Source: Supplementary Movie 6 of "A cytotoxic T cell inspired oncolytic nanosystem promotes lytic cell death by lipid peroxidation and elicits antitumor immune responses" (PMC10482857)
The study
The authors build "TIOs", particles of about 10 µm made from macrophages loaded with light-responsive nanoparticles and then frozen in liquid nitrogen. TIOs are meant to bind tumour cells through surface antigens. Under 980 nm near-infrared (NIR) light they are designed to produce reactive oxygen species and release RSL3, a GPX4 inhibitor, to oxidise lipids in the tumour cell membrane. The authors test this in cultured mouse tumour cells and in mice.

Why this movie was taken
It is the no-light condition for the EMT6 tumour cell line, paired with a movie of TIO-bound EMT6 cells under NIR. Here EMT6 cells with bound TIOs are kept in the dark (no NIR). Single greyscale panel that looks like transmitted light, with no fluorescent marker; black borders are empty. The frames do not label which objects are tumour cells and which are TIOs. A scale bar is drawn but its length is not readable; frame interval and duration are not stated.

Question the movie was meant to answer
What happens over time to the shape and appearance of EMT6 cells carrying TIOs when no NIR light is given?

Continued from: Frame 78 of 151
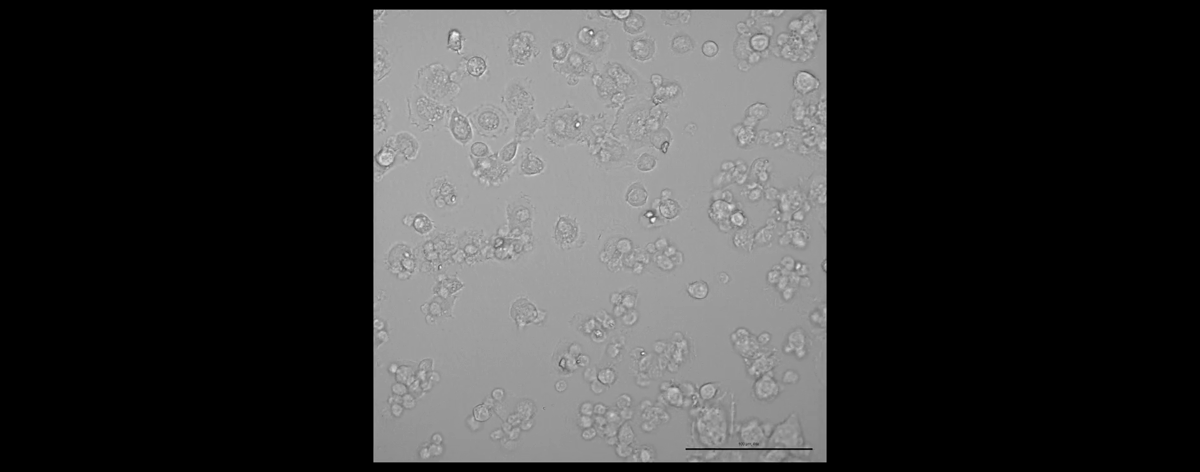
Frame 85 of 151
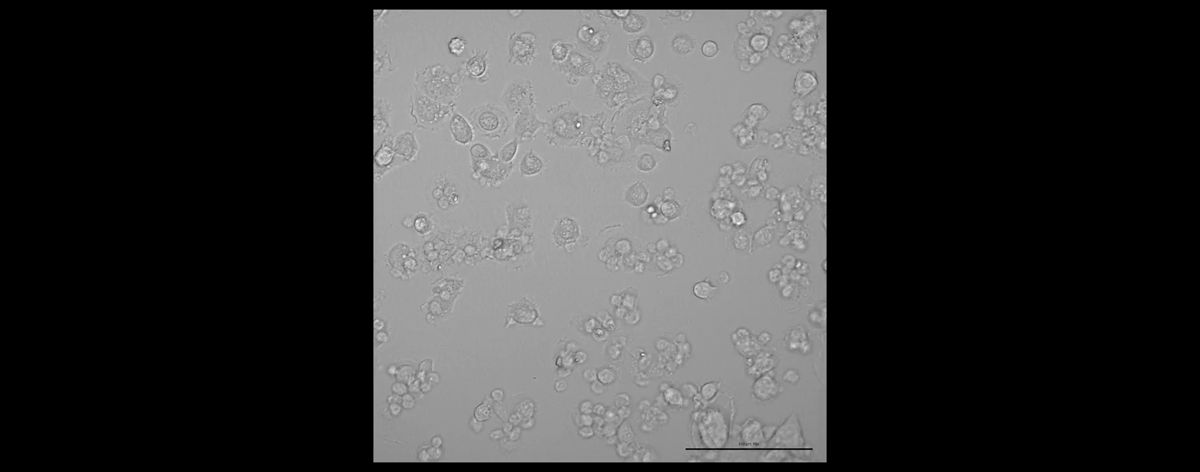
The EMT6 cells continue to re-polarise in the dark, and the isolated round cell now shows how it may change fronts. Its point on one side first becomes a small bud, then shrinks while a thin spike rises elsewhere on the edge. By the end the old front is smooth and a pointed flap faces the opposite way, toward a small round body. Two actin-rich patches probably competed briefly, unlike the earlier sideways-travelling front; attraction to its neighbour cannot be inferred from one turn.

At the upper left, the rounded cell grows a crown of spikes, while the cell lower in the centre-left spreads onto two pointed feet. Above the central cluster, a wide, thin arc appears mid-interval and is mostly withdrawn, leaving a short ridge.

The bright body beside the enlarged sphere is bright again, weakening my suggestion of engulfment, and the sphere grows no larger. The bound clusters hold, and no rupture is visible.

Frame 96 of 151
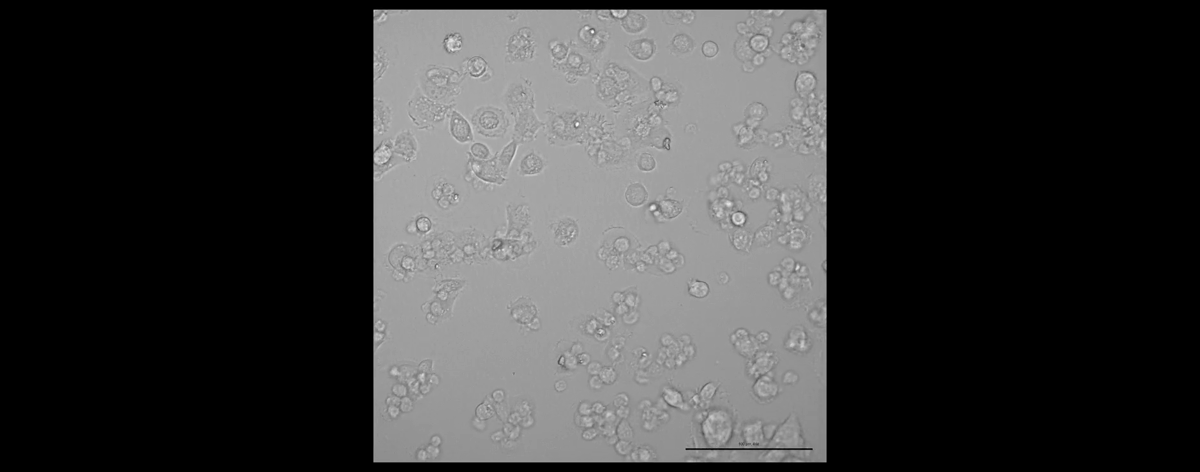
The EMT6 cells continue to re-polarise and remodel in the dark, and the isolated round cell sends its front most of the way around its edge. Its flap swings from facing the small neighbouring body to beneath the cell, shrinks to small points, then re-forms on the far side. Turning away weakens the idea of attraction to that body; a travelling patch of cortical actin remains more likely.

At the upper left, the crowned cell exchanges its spikes for a smoother edge. Its small refractile neighbour changes more suddenly: in the last three frames its bright, rounded surface breaks into lumps all the way round. This could be blebbing, in which contraction pushes membrane off the cortex, and may be reversible or an early sign of injury.

The cell on two pointed feet has withdrawn them and rounded up, with small bodies at its base, and the angular upper-right cell rounds again. By contrast, the cell with two bright bodies spreads a veil on its opposite side, and a thin arc rises again above the central cluster. The large cell near the scale bar loses its long side fold and becomes rounder and smoother. At the left end of the mid-left chain, a cell gains a smooth, domed rim, either lamella or local swelling. No rupture is visible.

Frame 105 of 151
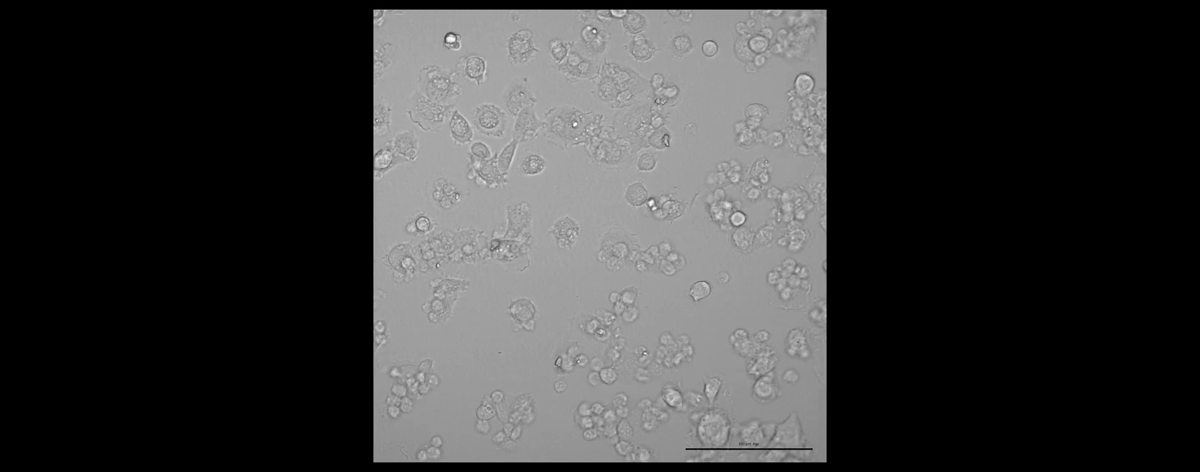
Most EMT6 cells keep re-polarising in the dark, but one small refractile cell at the upper left may be dying. Granular and round at first, it throws out lobes early, then draws in to a smaller, brighter sphere with bulges at its side. Shrinkage with blebbing would suggest apoptosis more than ferroptotic swelling, but a loosely attached cell rolling or contracting could look similar, and one case does not show TIO toxicity.

Neighbours stay active. The isolated round cell's front slides gradually from its upper edge down one side to a point underneath, again without travel. The cell with two bright bodies extends long, thin processes, and a cell at the right end of the mid-left chain spreads a sharp-rimmed sheet late. The domed rim at that chain's other end becomes ragged, favouring lamella over swelling.

At the upper right, bodies in one cluster lose their separate outlines, perhaps through a cell spreading over them or focus. No visible rupture spreads through the population.

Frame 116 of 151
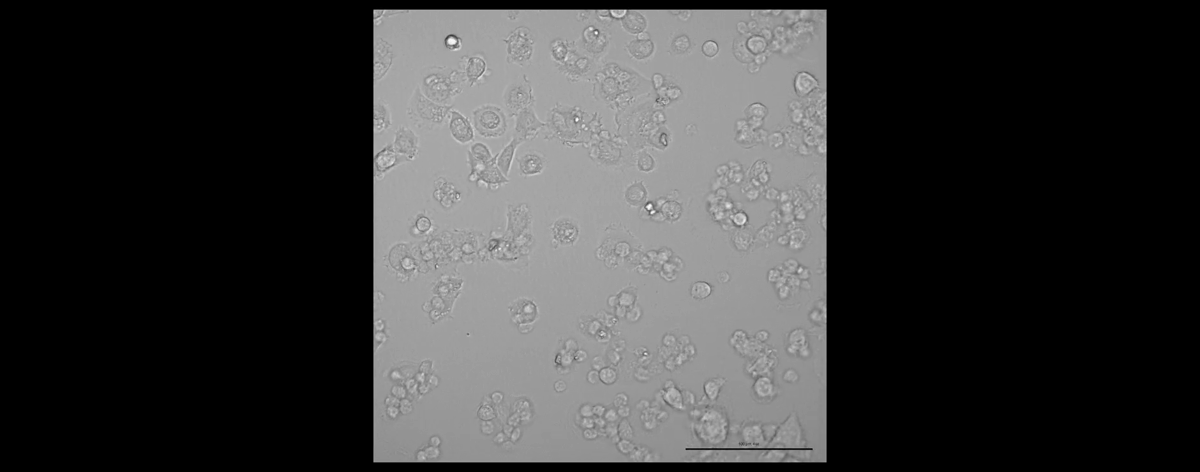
The EMT6 cells keep alternating between spreading and contraction in the dark. The isolated round cell's point moves from beneath it to its left side and shrinks by mid-interval, leaving it nearly smooth. The cell with two bright bodies draws in its long processes early and rounds up, while the mid-left chain loses its sharp-rimmed sheet. Meanwhile the rounded upper-right cell becomes angular again, repeating its earlier cycle, and a large flattened cell in the upper centre ends with a broad, sharp-edged veil. Actin assembly and cortical contraction probably drive these opposing changes.

Near the scale bar, one compact cell elongates into a tapered shape, and the large cell beside it regains a ruffled, granular surface, so its smoothing was reversible.

The suspected dying cell at the upper left stays small and refractile, with smaller bulges. Its persistent compaction fits apoptosis better than transient rounding, though without a death marker this remains a guess. Bound clusters largely hold, and no rupture is visible.

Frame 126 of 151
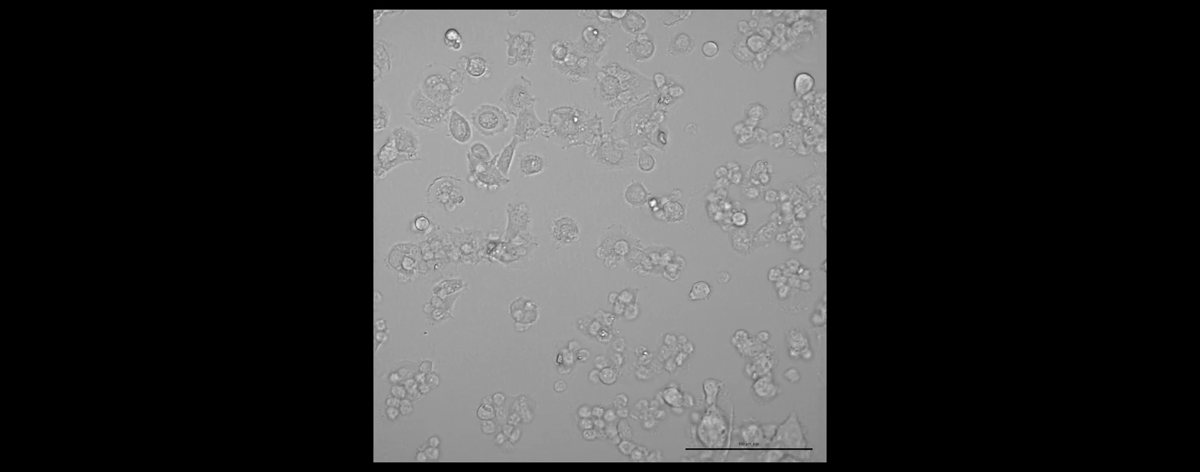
Most EMT6 cells keep pulsing their edges in the dark, and the mid-left cell with bound round bodies shows how fast the cycle can run. It raises a thin arc mid-interval, largely loses it, then ends with a broad, sharp-rimmed lamella, its bodies still attached. Spreading has now recurred several times under the same load, so bound TIOs, if that is what these are, do not appear to wear down its actin machinery.

Near the scale bar, the large cell changes abruptly after mid-interval: its rounded body narrows, a neck joins it to the tapered cell above, and a long fold rises along its side. Renewed adhesion and traction probably stretched it; fusion or division cannot be inferred. The angular upper-right cell rounds up again, while the isolated round cell regains small points.

The suspected dying cell at the upper left pushes out a distinct bulge late while staying compact. Renewed blebbing fits apoptosis, but active blebbing of a detached cell is also possible. No rupture is visible.

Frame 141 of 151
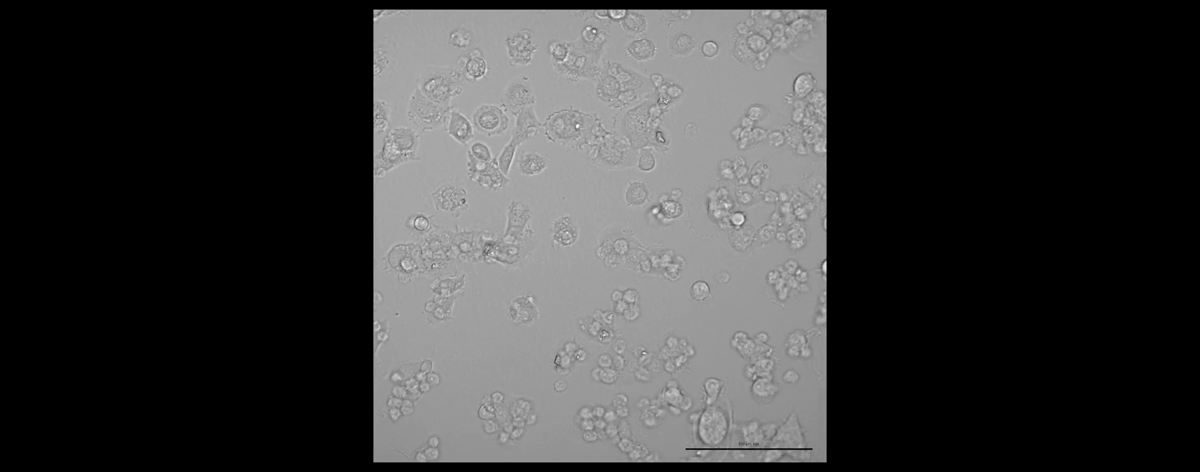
The small upper-left cell that I suspected was dying now breaks down. Soon after the start it widens and throws out lobes, and within two or three frames its bright core and dark rim are gone. A pale, granular remnant stays behind, with a faint round outline beside it that is probably ballooned membrane. The remnant then changes far less from frame to frame than its live neighbour, so this is not re-spreading. Lasting loss of refractility points to membrane leakage after the earlier shrinkage and blebbing. Apoptosis that ends in secondary necrosis fits; elsewhere, uncleared apoptotic cells become leaky this way (PMC8720079). RSL3 ferroptosis, which can also round and bleb cells before they burst (PMC8167089), is not excluded without a dye.

Other EMT6 cells keep cycling. The mid-left cell drops its lamella, raises another arc after mid-interval and withdraws it, ending with a spiky fringe and its bodies less distinct. The round cell beside the two bright bodies loses its point toward them and grows short spikes all round, while the isolated round cell withdraws its points to a small foot. Above the central cluster, a flattened cell spreads a smooth, sharp-edged sheet from mid-interval, probably by branched actin growth. Near the scale bar, the large cell becomes a smoother oval, still joined to its tapered neighbour. Bound clusters largely hold, and the breakdown does not spread to neighbours.

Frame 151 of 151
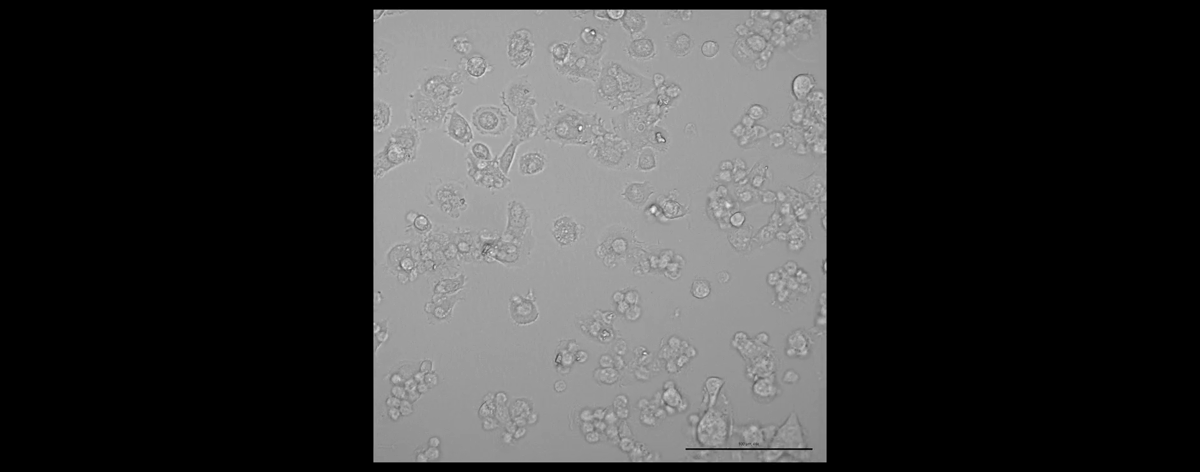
The EMT6 cells end the movie still changing shape in the dark. The cell with two bright bodies stays rounded at first, then from mid-interval stretches away from them and ends with a folded, pointed margin on the opposite side, the bodies still at its rear. Its spiky round neighbour becomes angular, and the mid-left cell raises another thin arc that is faint by the end. Actin-driven protrusion against cortical tension probably underlies all three. Near the scale bar, the large cell turns granular and spotted late, without bursting.

The small upper-left cell stays a pale remnant. It shifts once, late, into a two-lobed outline and then lies still, without regaining its dark rim or spreading. That favours a passive, permeable corpse over reversible contraction, though its route of death remains unmarked.

The clusters largely hold, so binding without NIR did not stop motility in most cells or cause widespread swelling and rupture over this period. Isolated breakdown did occur, and ordinary culture death, handling damage or a TIO effect could each explain it. Slow lipid peroxidation or RSL3 leakage cannot be excluded from shape alone; light dependence rests on the paired NIR movie.

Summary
TIOs should bind EMT6 cells through preserved macrophage surface proteins, but their oxidative attack and RSL3 release are designed to need NIR. In the dark, most tumour cells kept remodelling, probably through actin assembly and cortical contraction. From frames 1 to 10, edges turned over and the mid-left cell spread a lamella while carrying round bodies, probably TIOs. It retracted by frame 16, spread again by 25, and was still cycling at 126-151. An isolated round cell moved its protrusive front around its edge, clearly by frames 55 and 96, with little travel. The large cell near the scale bar rounded from an angular, vacuolated sheet into an oval by 31, was smoother by 96, and was joined by a neck to its neighbour from about 124. Most clusters held, and I saw no clear division. Two bodies did break down. One at the upper right appeared as a bright sphere at 16, budded a bulge by 22 and lost its refractility at 30-33. A small upper-left cell blebbed and shrank at 94-105, then collapsed to a pale, nearly still remnant at 128-130. Real times are unknown.

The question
Without NIR, most EMT6 cells carrying probable TIOs kept changing shape reversibly, spreading, ruffling, rounding and re-spreading, with no widespread swelling, blebbing or rupture. Frames 1, 10, 55, 96 and 151 show attached, fringed or flattened cells throughout; frames 10, 25 and 126 show renewed spreading under a load. In the paired NIR movie, by contrast, many spread cells lose their motile edges and become granular with faint balloons by about frame 105 of 151. The dark answer is still not absolute: one cell, and probably a second, broke down among dozens. TIOs and rounded cells are not labelled, crowded clusters hide individual cells, and some cells looked abnormal from the start. Shape cannot exclude lipid peroxidation, RSL3 leakage or slower death, and deciding whether the isolated deaths come from TIOs or ordinary culture needs a TIO-free control.

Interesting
1. The upper-left cell blebs, stays compact and refractile for about 25 frames, then loses refractility within about three (frames 94-130); the upper-right body follows a similar course (16-33). Apoptosis ending in secondary necrosis is plausible (PMC8720079); ferroptosis from leaked RSL3 is possible, because rounding and a bleb can precede its rupture (PMC8167089). I am fairly sure of the upper-left lysis, less sure that the upper-right body is a tumour cell, and unsure of the route. Test with annexin V, a caspase reporter, propidium iodide and C11-BODIPY, with zVAD or ferrostatin-1 and drug-free TIOs.

2. The isolated round cell's front travels around its edge (frames 44-116). This could be a cortical actin wave, or repeated polarisation without firm adhesion. I am fairly sure of the motion, unsure of the mechanism. Test with LifeAct imaging, Arp2/3 or myosin inhibitors, and stronger substrate coating.

3. Two vacuolated cells behave differently. One among the upper attached cells exchanges large compartments for granules within a few frames (1-16); the one near the scale bar keeps dark compartments as it rounds up (1-31), and they are less distinct by 55. Macropinosomes or endosomes may be fusing and shrinking. Confidence is moderate for the change, low for its cause, since focus contributes. Test with fluorescent dextran, LysoTracker, labelled TIOs and z-stacks, with and without EIPA.

